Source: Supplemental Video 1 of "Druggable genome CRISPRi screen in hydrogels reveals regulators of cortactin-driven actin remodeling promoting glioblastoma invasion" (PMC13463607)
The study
The authors grow human glioblastoma cells in 3D hyaluronic acid-RGD hydrogels that mimic brain matrix, and test what two enzymes do in invasion: aurora kinase B (gene AURKB) and the phosphatase LMW-PTP (gene ACP1).

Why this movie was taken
To compare cells under drug treatment as they face a high molecular weight hydrogel. In these devices cells are seeded in an open channel, which stands for the tumor core, with gel around it. In earlier work with this gel the authors described leader cells with long protrusions, and followers. Three greyscale panels side by side, labelled: left, AZD1152-HQPA (AURKB inhibitor, 0.25 µM); middle, LMW-PTP Inhibitor I (ACP1 inhibitor, 2 µM); right, vehicle. The supplement calls the cells GBM43; the main text says U87, so the line is uncertain. What the bright signal reports is not stated. No clock is printed; frame interval and total time are not given. The scale bar (left panel) has no stated length.

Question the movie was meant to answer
Does either inhibitor change how cells move from the channel into the gel, compared with vehicle, and if so how?

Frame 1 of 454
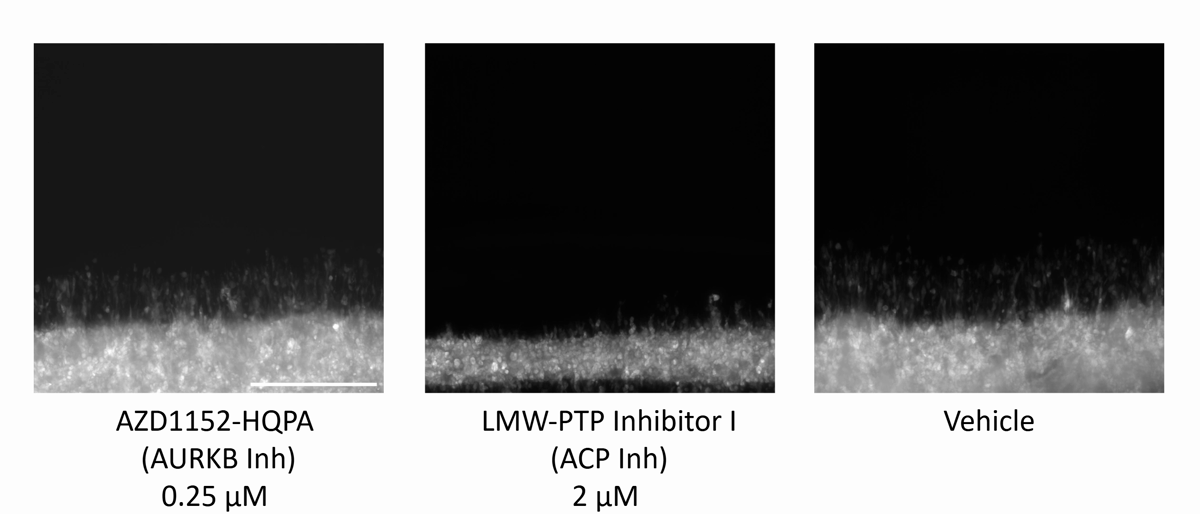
Glioblastoma cells packed in an open channel, the stand-in for tumor core, face a hyaluronic acid-RGD gel that they must enter by gripping and pulling. In other work, such cells hold hyaluronan through CD44 and RGD through integrins, and extend actin- and microtubule-filled protrusions before actomyosin contraction hauls the body through the tight mesh. AURKB is best known for chromosome segregation and cytokinesis, so blocking it could change cell number and size as well as motility. LMW-PTP removes phosphate from tyrosine kinase receptors and from adhesion and Rho regulators, so its loss could upset the cycle of attachment and release.

Invasion is already under way. Under vehicle, a sparse band of cells lies ahead of the dense mass, many drawn out into thin processes at right angles to the interface, as expected of cells pulling into the gel, with rounder bodies among them. The AURKB-inhibited culture has a similar, slightly shallower band. The ACP1-inhibited cells remain mostly in the channel, with a few short outgrowths mainly along one half of the edge.

The cultures therefore start unequal. This may be an earlier drug effect or differences in seeding; further advance from each starting front will be the fairer test.

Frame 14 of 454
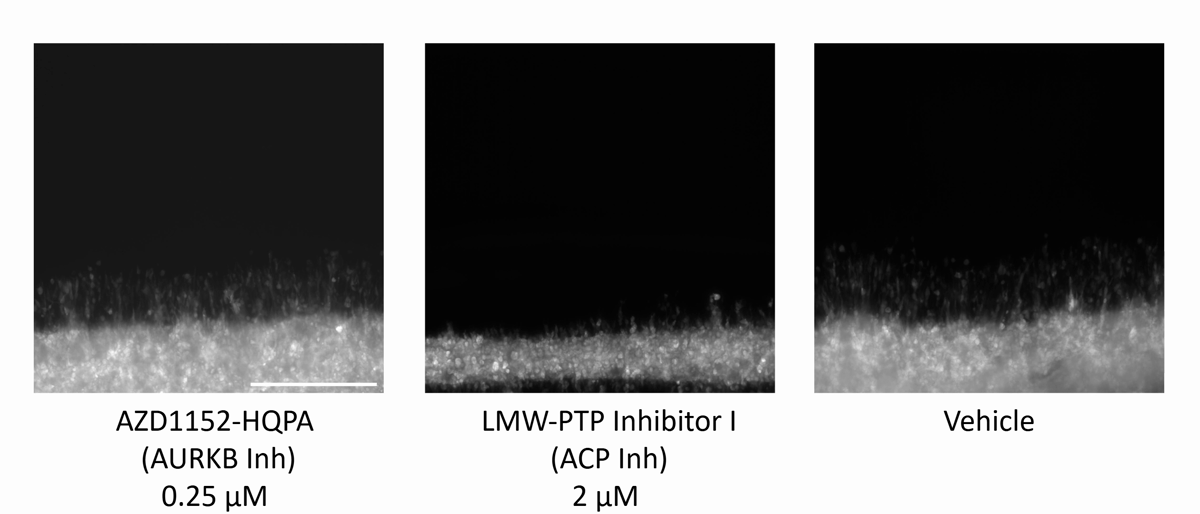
The cultures are settling more than invading. In all three, invaders and channel cells slide the same way along the interface, most under vehicle and AURKB inhibition and least under ACP1 inhibition. Crawling cells would not step sideways in unison, so the devices or gels are probably relaxing after handling. Under vehicle the invaders slide further than the packed mass, which suggests that the gel shears as it settles.

Depth ahead of each interface hardly changes, as expected if each step through the gel needs a slow round of extending, gripping, contracting and releasing. The vehicle and AURKB-inhibited cells stay drawn out across the interface. Keeping that shape suggests they remain polarised, but does not show that they are moving normally.

The ACP1-inhibited cells stay mostly in the channel. This fits cells that grip without releasing well, but also cells that cannot build traction.

A dark crease crosses the vehicle mass, perhaps where cells have pulled apart or the mass has folded. The interval is too short to separate the treatments by speed.

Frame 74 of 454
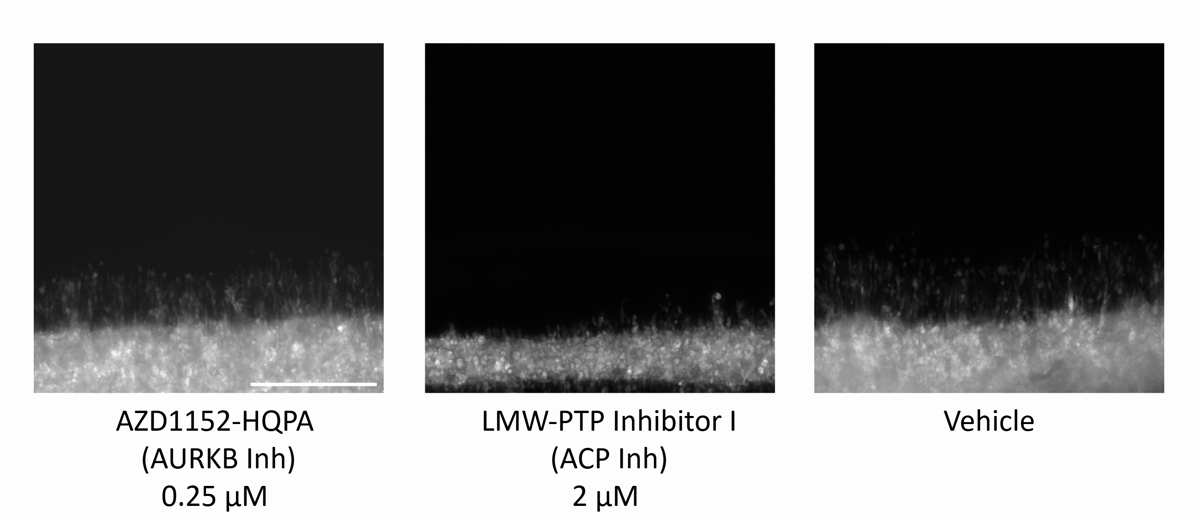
The invading cells are reshaping and adjusting their positions more than they are advancing as a front. Under vehicle, the outermost cells gain very little depth, yet a bright cell or tight cluster at the interface narrows into a slender spindle, pointing into the gel without its centre moving forward. That would fit side processes being withdrawn as one axis of pull wins, probably through local actomyosin contraction, although rotation or a focus change could look similar.

The AURKB-inhibited cells keep their drawn-out shapes and nearly the same depth, so over this interval they do not clearly lag behind vehicle. The ACP1-inhibited culture still holds its short outgrowths; the most prominent stays in place, neither retracting nor leading others outward. Its persistence argues against simple loss of attachment, but cannot separate poor release from weak traction.

The vehicle crease persists without clearly widening, which weakens the idea that cells there are steadily pulling apart.

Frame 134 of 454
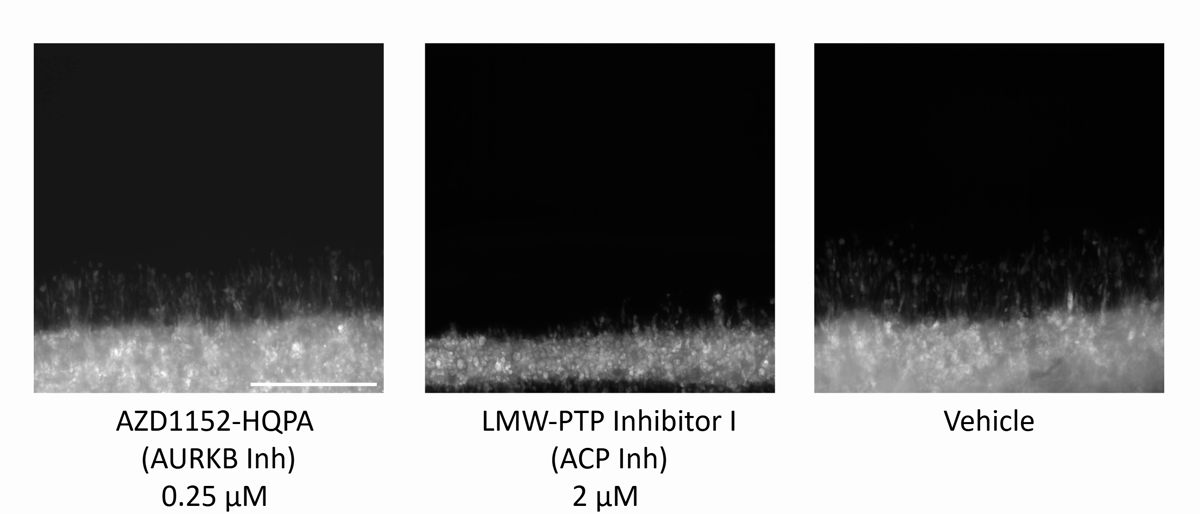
The bright vehicle spindle is now extending its process. The tip reaches further into the gel while the body lengthens and stays beside the interface, so the distance from body to tip grows by roughly a sixth. Actin and microtubules are probably pushing the process forward while the rear is held by neighbours or adhesions.

The vehicle front also sits deeper, but the interface and the crease shift by more than half as much, so a good part of the gain is the whole mass moving and only the rest is likely crawling. At the tip of the front, a larger round cell closes on the small one ahead of it, and a neighbouring pair draws level with and slightly passes them. The leading position is therefore shared and can change hands.

The AURKB-inhibited interface stays still while its front edges forward, so its net gain is about the same as vehicle's. Its cells remain drawn out, so the drug leaves polarising and pulling working, as is plausible if AURKB acts mainly in division.

The ACP1-inhibited outgrowths gain nothing. Their stasis looks less like a mere late start, although unequal seeding remains possible.

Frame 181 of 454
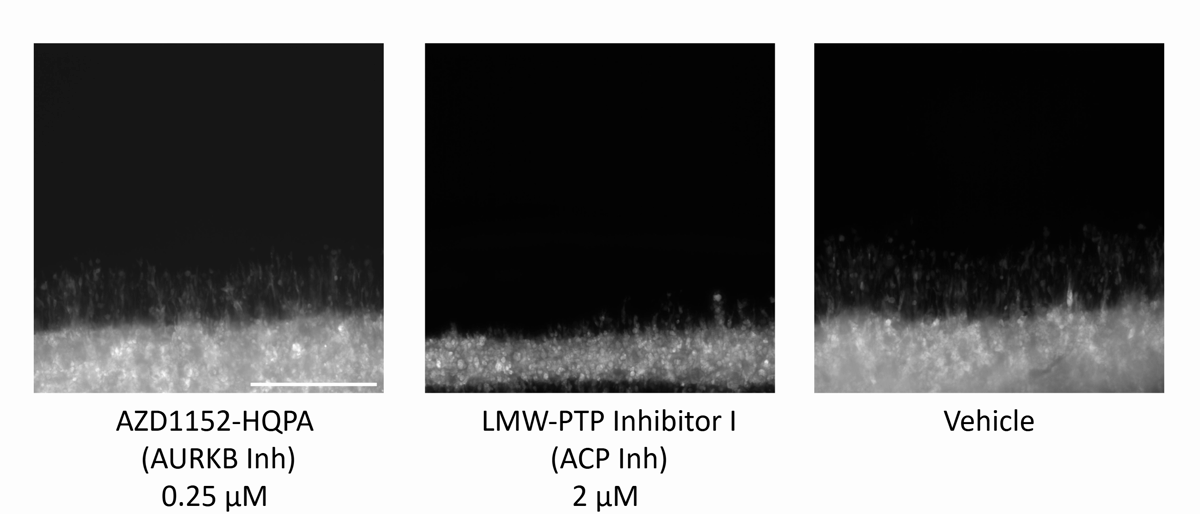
The invading cells stay in the same slow regime, and two cultures share it. Under vehicle the front moves on about as far as before, but roughly half of that is shared with the interface and crease. At its tip the larger round cell has caught the small one ahead, so the two now touch or overlap. The bright spindle keeps its long process; its body is only carried along with the interface. Extension has outrun body movement so far, so bringing the body through the mesh or freeing the rear is probably the slow step.

The AURKB-inhibited front gains about the same net depth as vehicle's over an interface that stays nearly still. One of its cells begins to stand slightly further ahead of its neighbours. AURKB inhibition typically blocks cytokinesis, so if the drug is acting here, this advance does not need a steady supply of new daughter cells, though divisions cannot be resolved.

The ACP1-inhibited outgrowths neither extend nor collapse. The gains elsewhere are only a few percent of band depth, so this interval adds a little, not much, to the difference.

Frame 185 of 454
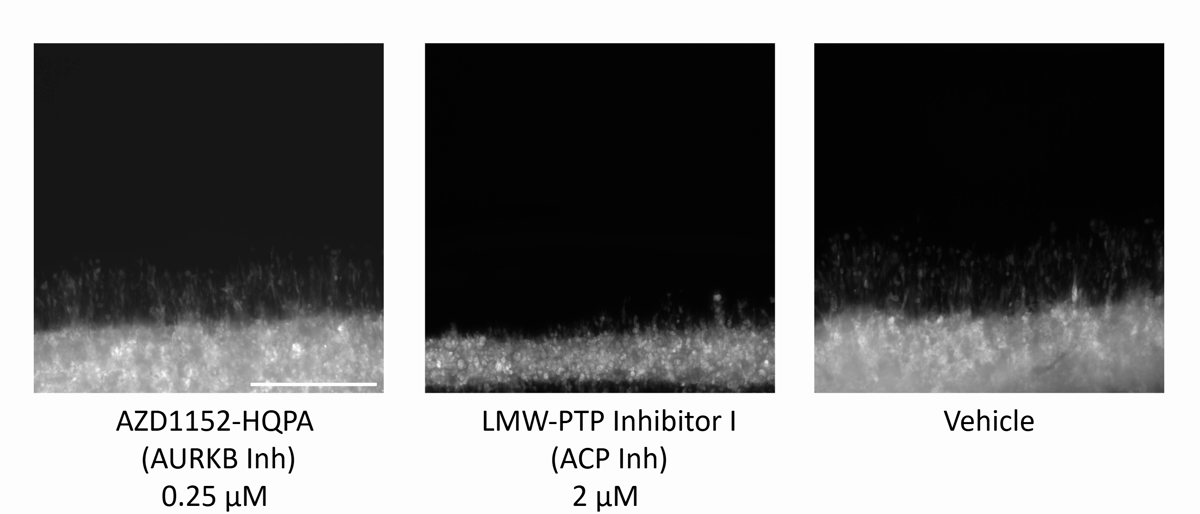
The vehicle cells are being carried together rather than crawling. Between two successive images the outermost cells, the bright spindle at the interface, the crease and cells deep in the channel all shift in the same direction, partly sideways along the interface and partly toward the gel. Independently migrating cells would not step together like this, so the sample probably moved, or the gel and cell mass deformed. Sideways, the channel cells shift only about half as far as the outer band, so the culture shears instead of moving as a rigid block. That favours a sudden release of strain in the gel or mass over simple movement of the stage.

The spindle keeps its narrow shape and fine process, showing no new contraction or rear release. The AURKB- and ACP1-inhibited cells show no matching displacement or detectable advance, so the event is local to the vehicle device. Depth under vehicle is best judged from its own interface.

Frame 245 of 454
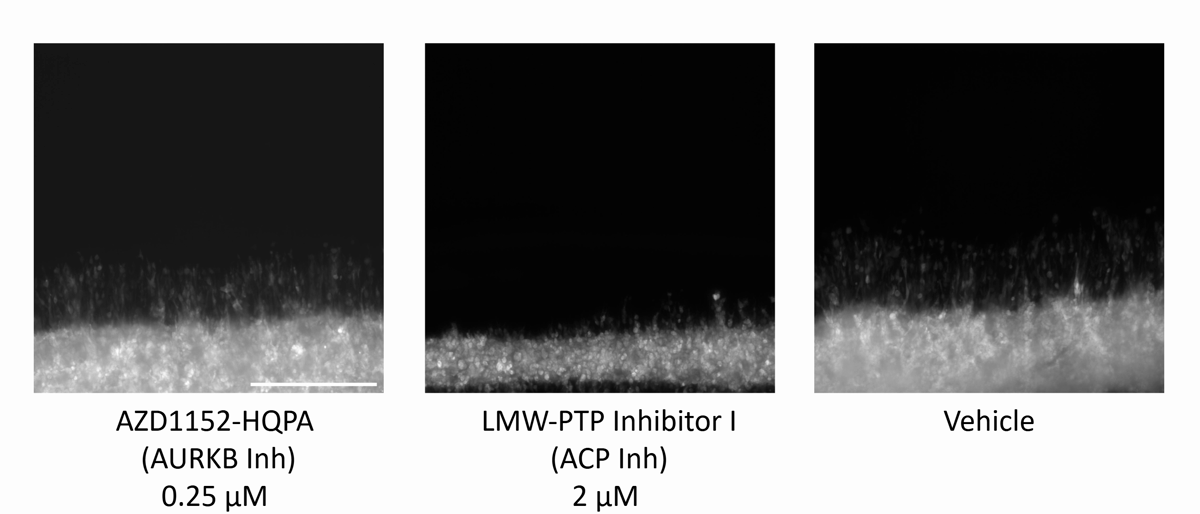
The vehicle culture finishes relaxing from its sudden shift and then creeps. The common sideways movement fades within the next few images, as strain in a soft gel would, while a slow shift of the whole mass toward the gel continues. Most of the outermost cells' gain is shared with the interface, leaving only a small net advance.

The bright spindle's body and the tip of its process move forward about as far as its local interface, so both are largely carried. The shaft between them brightens, perhaps as cytoplasm enters it or as it comes into better focus, and another bright cell is now distinct beside its foot. Among the leading vehicle cells, the pair beside the lone round cell is now clearly deepest.

The AURKB-inhibited cells gain at least as much net depth as vehicle, and without a moving interface. One drawn-out cell now stands ahead of its neighbours like a leader, with elongated cells behind it, so the inhibitor does not prevent such a cell from emerging.

The most prominent ACP1-inhibited outgrowth remains in place, which leans toward weak extension or traction as well as poor release.

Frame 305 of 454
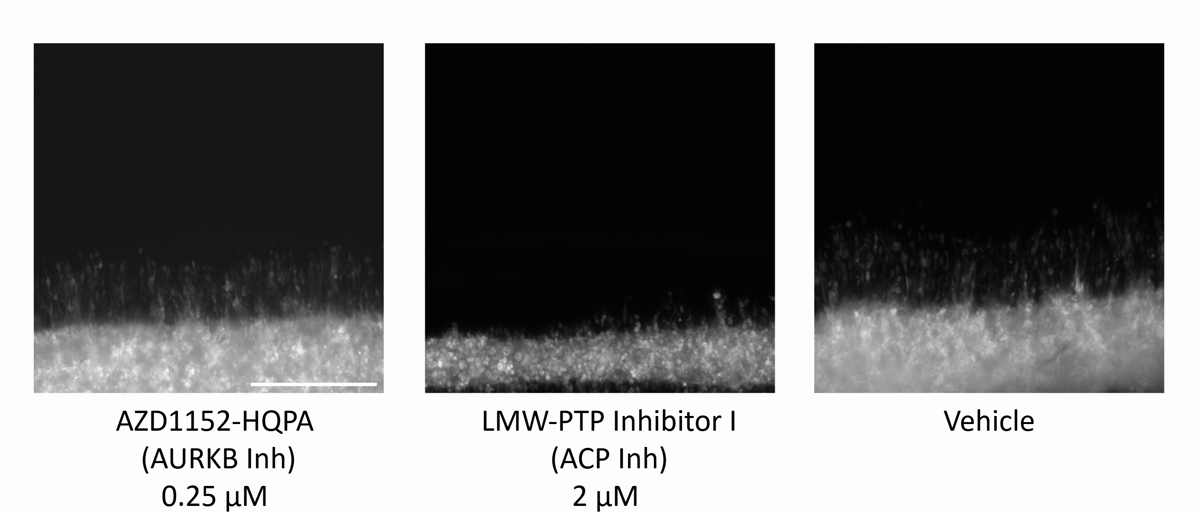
An AURKB-inhibited cell has now pulled clear of its band. It sits a few cell widths ahead of its neighbours and the band deepens behind it, so extension, traction and release all work well enough for a leader to separate under the drug. With its interface still, this culture's net gain at least matches vehicle's.

The vehicle cells also gain depth, but more than half of it is again shared by the interface and the crease, so slow crawling is superimposed on movement of the mass. The lone round cell at the front now trails a loose file of smaller rounded cells, as expected of followers using a leader's path, though contact between them cannot be seen.

The bright spindle's base broadens and becomes lobed. One lobe continues into the process while another lies beside it, so the base probably holds two cells, and its dimming need not mean retraction. The process reaches slightly further.

The most prominent ACP1-inhibited outgrowth again holds its place. Its attachment lasts, but productive traction, release or both remain limited.

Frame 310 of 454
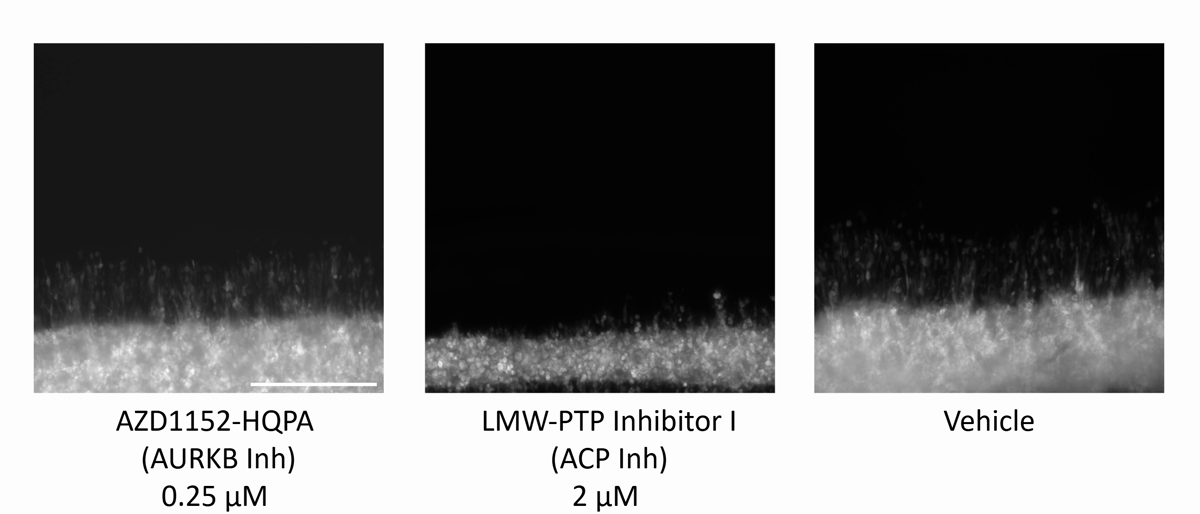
The glioblastoma cells make no resolvable advance, but only one new image falls between these frames, so this is a short look and not evidence of a pause. The vehicle front and interface shift together by a very small amount, in line with their slow long-term creep. No process visibly retracts and no body is hauled forward. Nothing like the large shared jump at frame 185 recurs, although all three cultures change slightly more than usual between images, so the small movements here are better read as a disturbance than as crawling.

The spindle's process stays extended above its lobed base, so its grip is maintained. This does not tell mesh confinement from a held rear.

The AURKB-inhibited leader keeps its place ahead of the drawn-out band, and the ACP1-inhibited outgrowths stay short and in place. Because no culture advances measurably in one step, the ACP1-inhibited cells' lack of movement here adds no evidence of a drug effect.

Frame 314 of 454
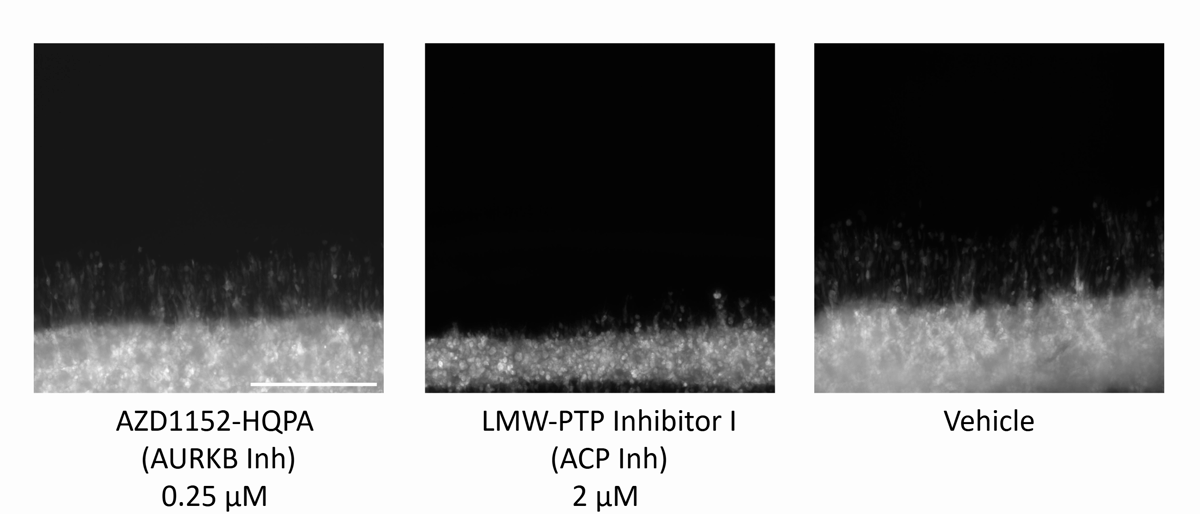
The cultures are disturbed slightly together while the cells themselves show no visible step. Again only one new image has been added. The AURKB-inhibited cells and their channel mass slip a little back along the interface, the ACP1-inhibited mass slips a little the other way, and the vehicle crease and front edge toward the gel. Movements shared by invaders and channel cells are not migration; a change in the devices or focus is more likely.

Under vehicle the elongated cells and the file behind the lone round cell keep their arrangement, and the bright spindle neither lengthens its process clearly nor draws its base away from the interface. Adhesions and actomyosin may be turning over and holding tension without net movement, but this cannot be seen at this scale.

The AURKB-inhibited leader stays out ahead, and the ACP1-inhibited outgrowths stay short and attached. This interval does not separate the treatments. Any drug effect on speed has to be judged over many tens of frames, and under vehicle measured from the interface.

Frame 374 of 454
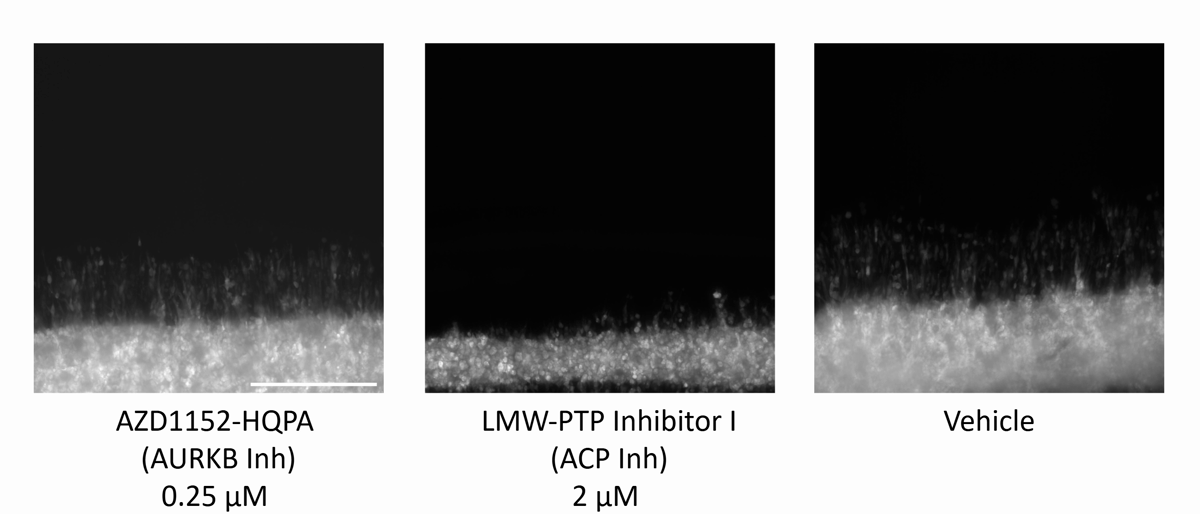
The bright vehicle spindle is changing from a body with a thin process into two bodies in line. The lower part of the process swells into a spindle-shaped body of its own, joined by a narrow waist to a bright, blocky body at the interface. Most simply, the first cell's body is squeezing forward along its process while a neighbour occupies the place behind it, although cells overlapping in depth could look similar. If so, this cell is completing the pull that its long process prepared.

The vehicle front deepens, with about half the gain shared by the interface and crease and the rear corner of the channel mass more exposed. The other half is net advance into the gel, the clearest so far, and it builds gradually.

The AURKB-inhibited cells gain almost the same net depth with their interface still, and their leader moves further ahead of its neighbours. Polarity, traction and release therefore all continue under the drug. The ACP1-inhibited outgrowths persist without lengthening, again pointing to stable attachment with little productive traction or release.

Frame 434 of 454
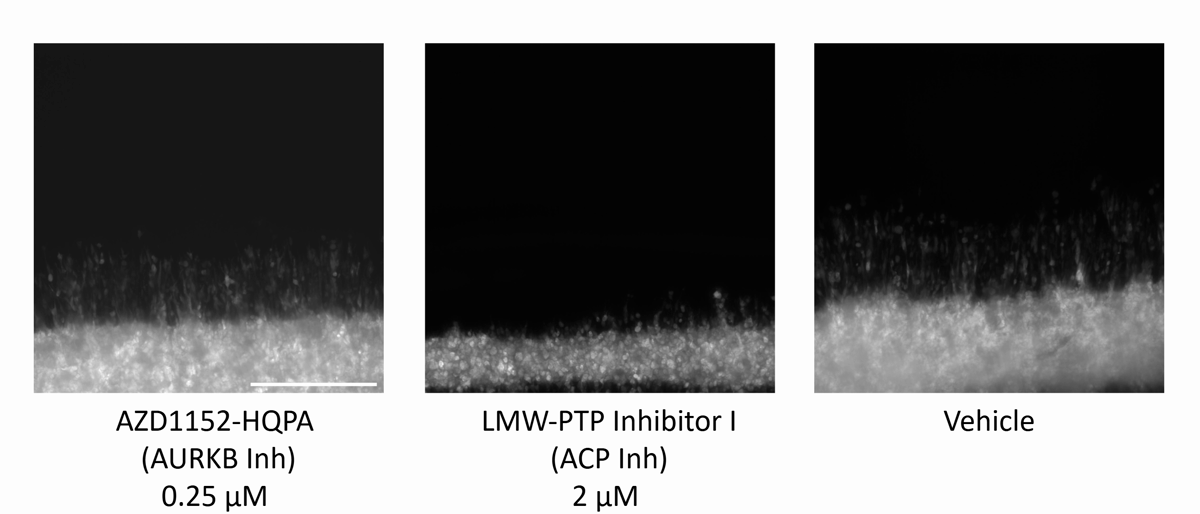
Two vehicle cells now enter the gel in single file where the bright spindle stood. The swollen body in the former process separates as a dim, slender cell. Behind it the bright body moves clear of the interface by a good part of its own length, much further than the interface shifts, leaving a dark gap at its rear. Contraction with release of the rear would produce this step. The order fits a leader followed by a second cell, although their identities before they separated are uncertain.

The vehicle front also advances, by about twice as much as its interface and crease. The lone round cell keeps its lead with the file of small rounded cells behind it, and the deepest pair moves on faster than the band.

The AURKB-inhibited leader is now several cell widths ahead of its neighbours, and the band behind it deepens, at a similar or slightly lower net rate than vehicle. The most prominent ACP1-inhibited outgrowth stays put, with at most a trace of net gain across that front, so these cells hold their attachments without turning them into advance; whether extension, traction or release fails remains open.

